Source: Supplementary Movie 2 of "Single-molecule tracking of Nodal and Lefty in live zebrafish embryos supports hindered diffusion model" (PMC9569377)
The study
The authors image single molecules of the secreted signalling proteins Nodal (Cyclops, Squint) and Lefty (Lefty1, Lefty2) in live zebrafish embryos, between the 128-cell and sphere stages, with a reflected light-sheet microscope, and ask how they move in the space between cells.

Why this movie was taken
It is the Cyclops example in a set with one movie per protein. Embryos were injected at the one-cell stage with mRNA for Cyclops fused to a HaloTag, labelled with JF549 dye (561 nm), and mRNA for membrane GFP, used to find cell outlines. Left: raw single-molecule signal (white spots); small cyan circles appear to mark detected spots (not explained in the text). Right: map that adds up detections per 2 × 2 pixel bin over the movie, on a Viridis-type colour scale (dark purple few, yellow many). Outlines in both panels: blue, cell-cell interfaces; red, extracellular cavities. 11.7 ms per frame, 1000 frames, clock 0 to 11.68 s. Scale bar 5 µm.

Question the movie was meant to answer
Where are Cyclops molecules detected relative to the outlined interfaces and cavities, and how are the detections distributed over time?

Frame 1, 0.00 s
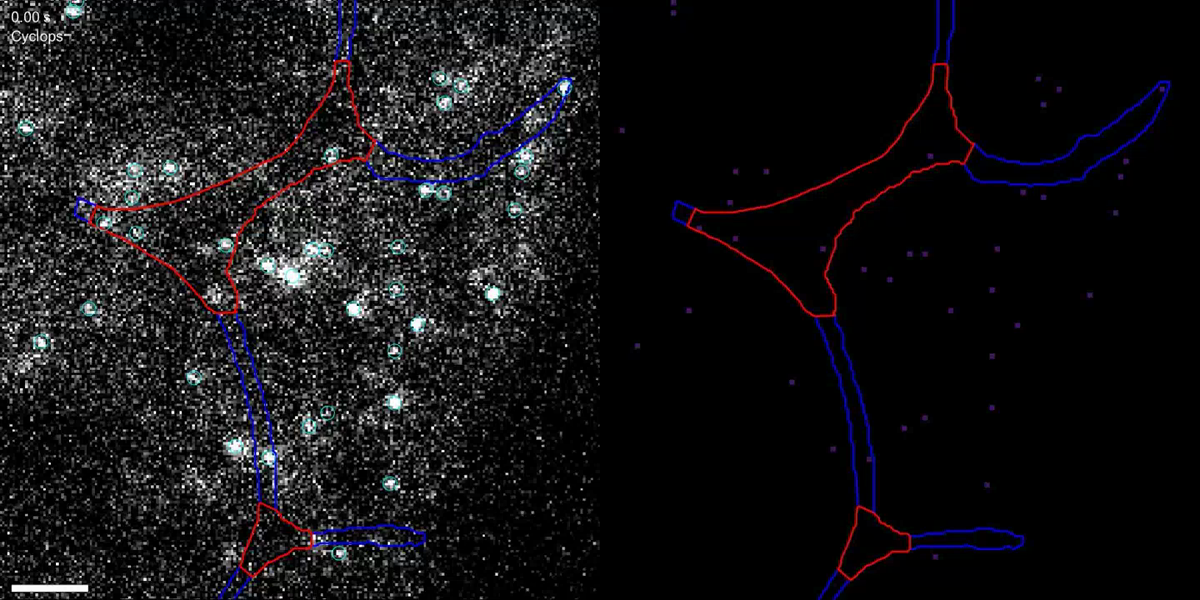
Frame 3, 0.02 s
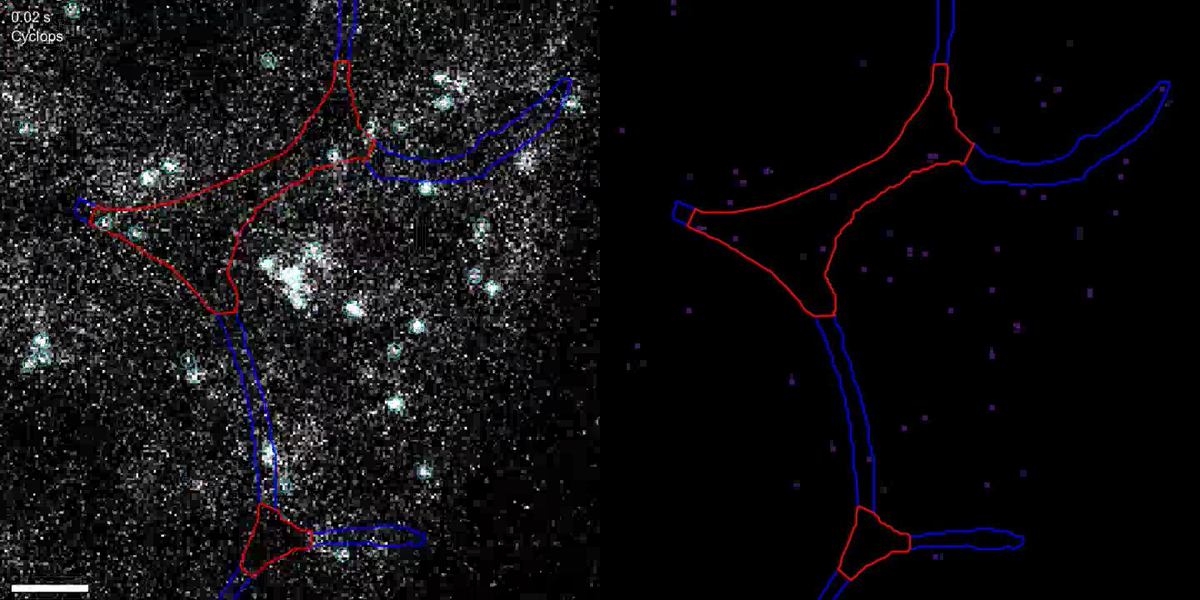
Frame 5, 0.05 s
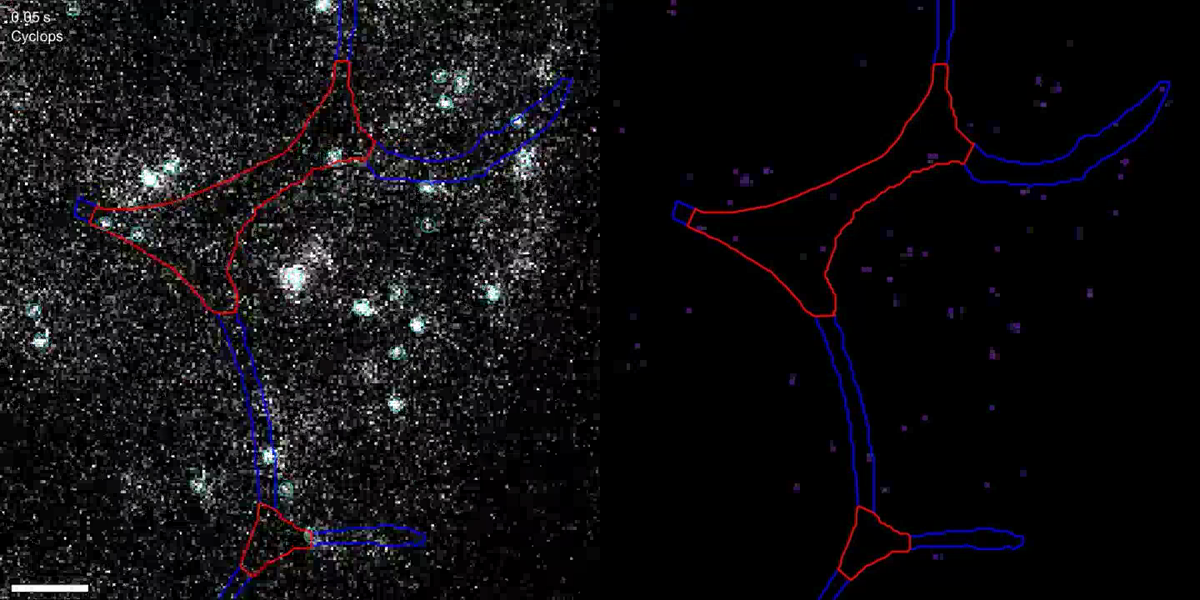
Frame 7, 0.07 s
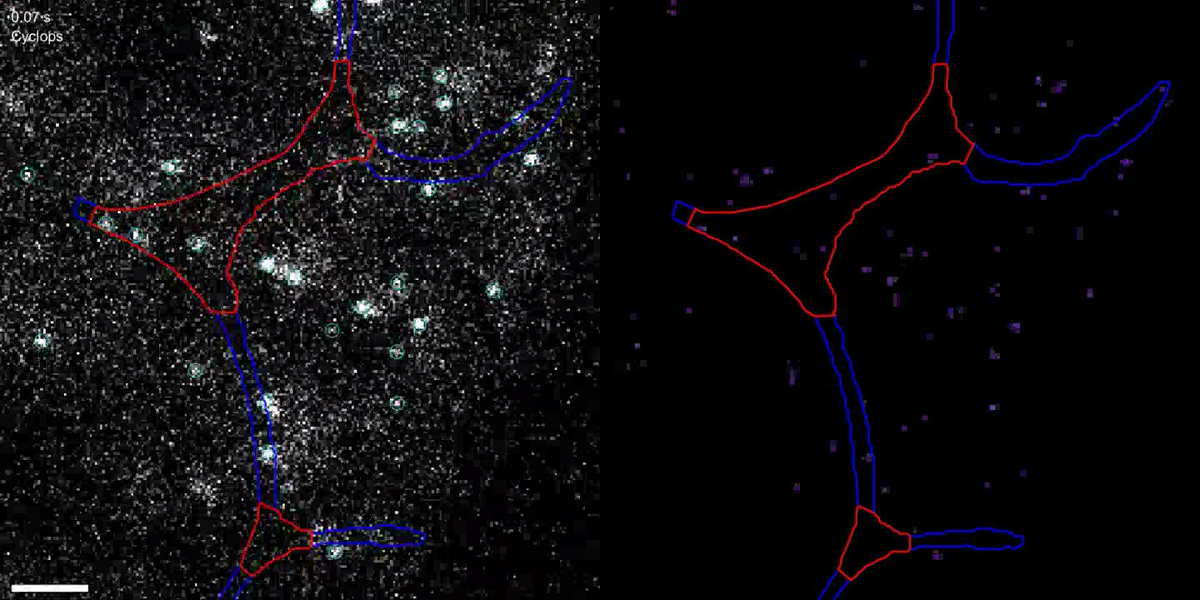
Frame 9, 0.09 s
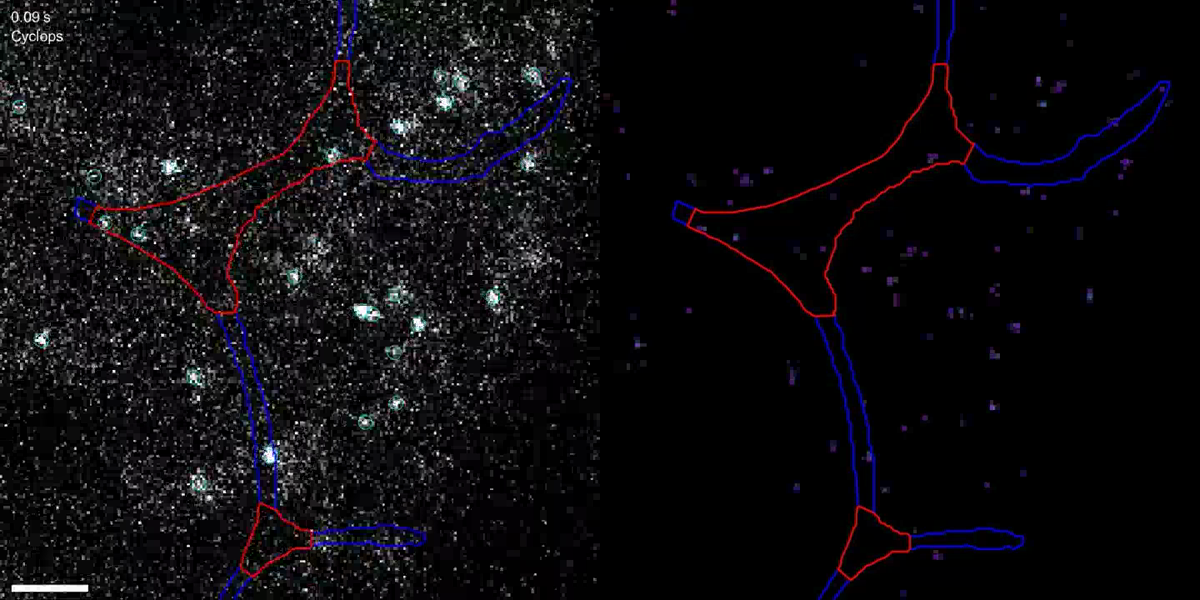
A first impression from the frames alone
Held Cyclops is mostly present at the start; almost no new long-lived binding starts although mobile ligand keeps arriving. Seen: four extracellular molecules are already held at 0.00 s. Over the next 11.7 s mobile Cyclops repeatedly visits both cavities, yet only one new hold of about a second is recognised (arm, about 3.0 to 4.2 s) and none starts after that. Inference: if binding were near steady state, about four bound molecules with about one new binding in 11.7 s imply a true residence of tens of seconds, far longer than the half second seen at the arm and long-interface sites, which would then mostly report dye loss. A rare, very long-lived bound state would matter for a short-range Nodal ligand. Caveat: bleaching shrinks the labelled mobile pool and counts are tiny, so the real on-rate is probably higher.

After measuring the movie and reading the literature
Early-held Cyclops: mostly dye loss, residence already published
In this one movie four of the five Cyclops molecules seen sitting still between cells are there from the first frame, but spots inside the cells show the same pattern, so it mostly reflects dye loss and cannot improve on the 16-second binding time the paper already measured.

What could not be tested comes first. Bleaching and unbinding cannot be separated in a continuously lit movie, there is no second full-field Cyclops movie, and steady state is assumed.

The asymmetry is seen. Of five clear holds inside the outlined extracellular space, four are present in the first frame (corner, second cavity site, arm, long interface) and one starts later, on the arm at 3.04-4.19 s. One similar hold lies about 1.6 um outside the outline and the corner brightens again late, so a generous count is three new. Re-inserted holds were recovered at similar rates throughout, so late ones were not simply missed. Mobile detections continue but fall 2-4 fold.

It is not specific to the extracellular space. Outside the outlines 17 of 24 holds also start in the first frames (p = 1.0 against 4 of 5). The density of those spots predicts 1.6 within the extracellular area, with a probability of 0.08 for four or more, so some of the four may be out-of-plane or intracellular. The simplest reading is a pre-labelled stationary population lost to bleaching.

The residence inference survives only in weak form. As a single state at steady state, one new per four held gives about 30 s, 95% interval 3 to over 1000 s; two or three give 10-17 s. A single 0.5 s state is very unlikely (p below 0.001), a single 16.2 s state fits. But bound Cyclops is a mixture. With the spectrum read by eye from Fig. 4d, 13-16 new holds of at least 0.23 s would be expected, or 6-7 of at least 1 s, against 1-3 seen (p 0.007-0.30). This mild shortage counts against a simple match with the published kinetics and suggests that the four are not a clean sample of exchanging ligand.

The paper already did the decisive experiment. Dark-interval imaging gave 16.2 +/- 2.6 s for half of bound Cyclops, and its event and state spectra carry the same contrast between arrivals and snapshots, explained in the method paper. Its track table shows about eleven bound tracks per movie with either continuous light or about seventeen-fold fewer exposures, although the latter needs longer tracks; I infer that bleaching hides long holds, with the caveat of a wider linking radius.

Other proteins: 0 of 4 movies show start-present extracellular holds, too few to claim specificity.

Verdict: observation confirmed in one movie; half-second residence rejected under stated assumptions; tens of seconds not established here but already published. Only the onset count is new, and it adds little.

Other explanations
1) Label loss from stationary pre-labelled spots is sufficient alone, with no residence information (about 0.35). For: same pattern outside the outlines, 17 of 24 versus 4 of 5, p = 1.0. Also, from the paper's table, bound tracks per movie over about 11.7 s are 11.1 in continuous light (minimum 5 frames, about 0.06 s) and 10.8 at 199 ms cycles (minimum 3 frames, about 0.4-0.6 s; about 17-fold fewer exposures). My inference: long holds are not rare once bleaching is reduced. Against that inference: linking radius also differs, 257 versus 485 nm. Against the rival alone: one new hold did start, and mobile ligand persisted.
2) Some of the four are intracellular or out-of-plane spots under the outlines (about 0.35 for at least one beyond doubt-free binding). The light sheet is about 3 um thick. Outside-spot density predicts 1.6 in the extracellular area including the long interface; P(>=4) = 0.08. Not excluded.
3) Early background (robust sd 8 versus about 3.7) hides new holds: small effect, 18-19 of 25 recovered early versus 20-23 later.
4) Corner is a cluster or rebinding site (about 0.4): gradual decline and late return fit, no clean single step. It would make 'four molecules' an undercount.
5) A rarely entered state much longer than 16 s (about 0.06): would also give few new holds; no direct evidence.

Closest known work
PMC9569377 (source; opened): same conclusion from 550-1418 Cyclops tracks per illumination condition with bleaching correction; differs in not counting hold onsets.
PMC7000831 (GRID method; opened): states that long-bound states dominate a snapshot and short ones dominate events, and that bleaching mimics dissociation; transcription factor, not ligand.
PMC9612913 (opened): cites the tens-of-seconds Nodal binding, and shows by FRAP that Oep and Type I receptors slow Squint; no single-molecule onsets.
PMC8266389 (opened): Oep-dependent capture restricts Nodal range; its model uses a 25 min mean dissociation time; no direct view of binding.
PMC4887204 (opened): Squint and Cyclops affinity for Acvr2b, about 60 and 120 nM; no residence times.
PMC3525670 (recalled guess): not in the collection, not used.
Left as new: only the 4-of-5 onset count in one movie.

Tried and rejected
Claim that the published binding time predicts the observed number of new holds: withdrawn, it holds only if all four are in the 16.2 s state; the full spectrum predicts 6-16.
Residence from hold duration: rejected; about 0.7 s median is shared with spots outside the outlines.
Ligand specificity from 0 of 4 other movies: not claimed; each has fewer start-present spots everywhere (4 or fewer outside in Movie 1, 5-11 in the others).
Molecule count at the corner from bleaching steps: no clean step.
First script used the wrong axis and was discarded; long-interface area was added later.

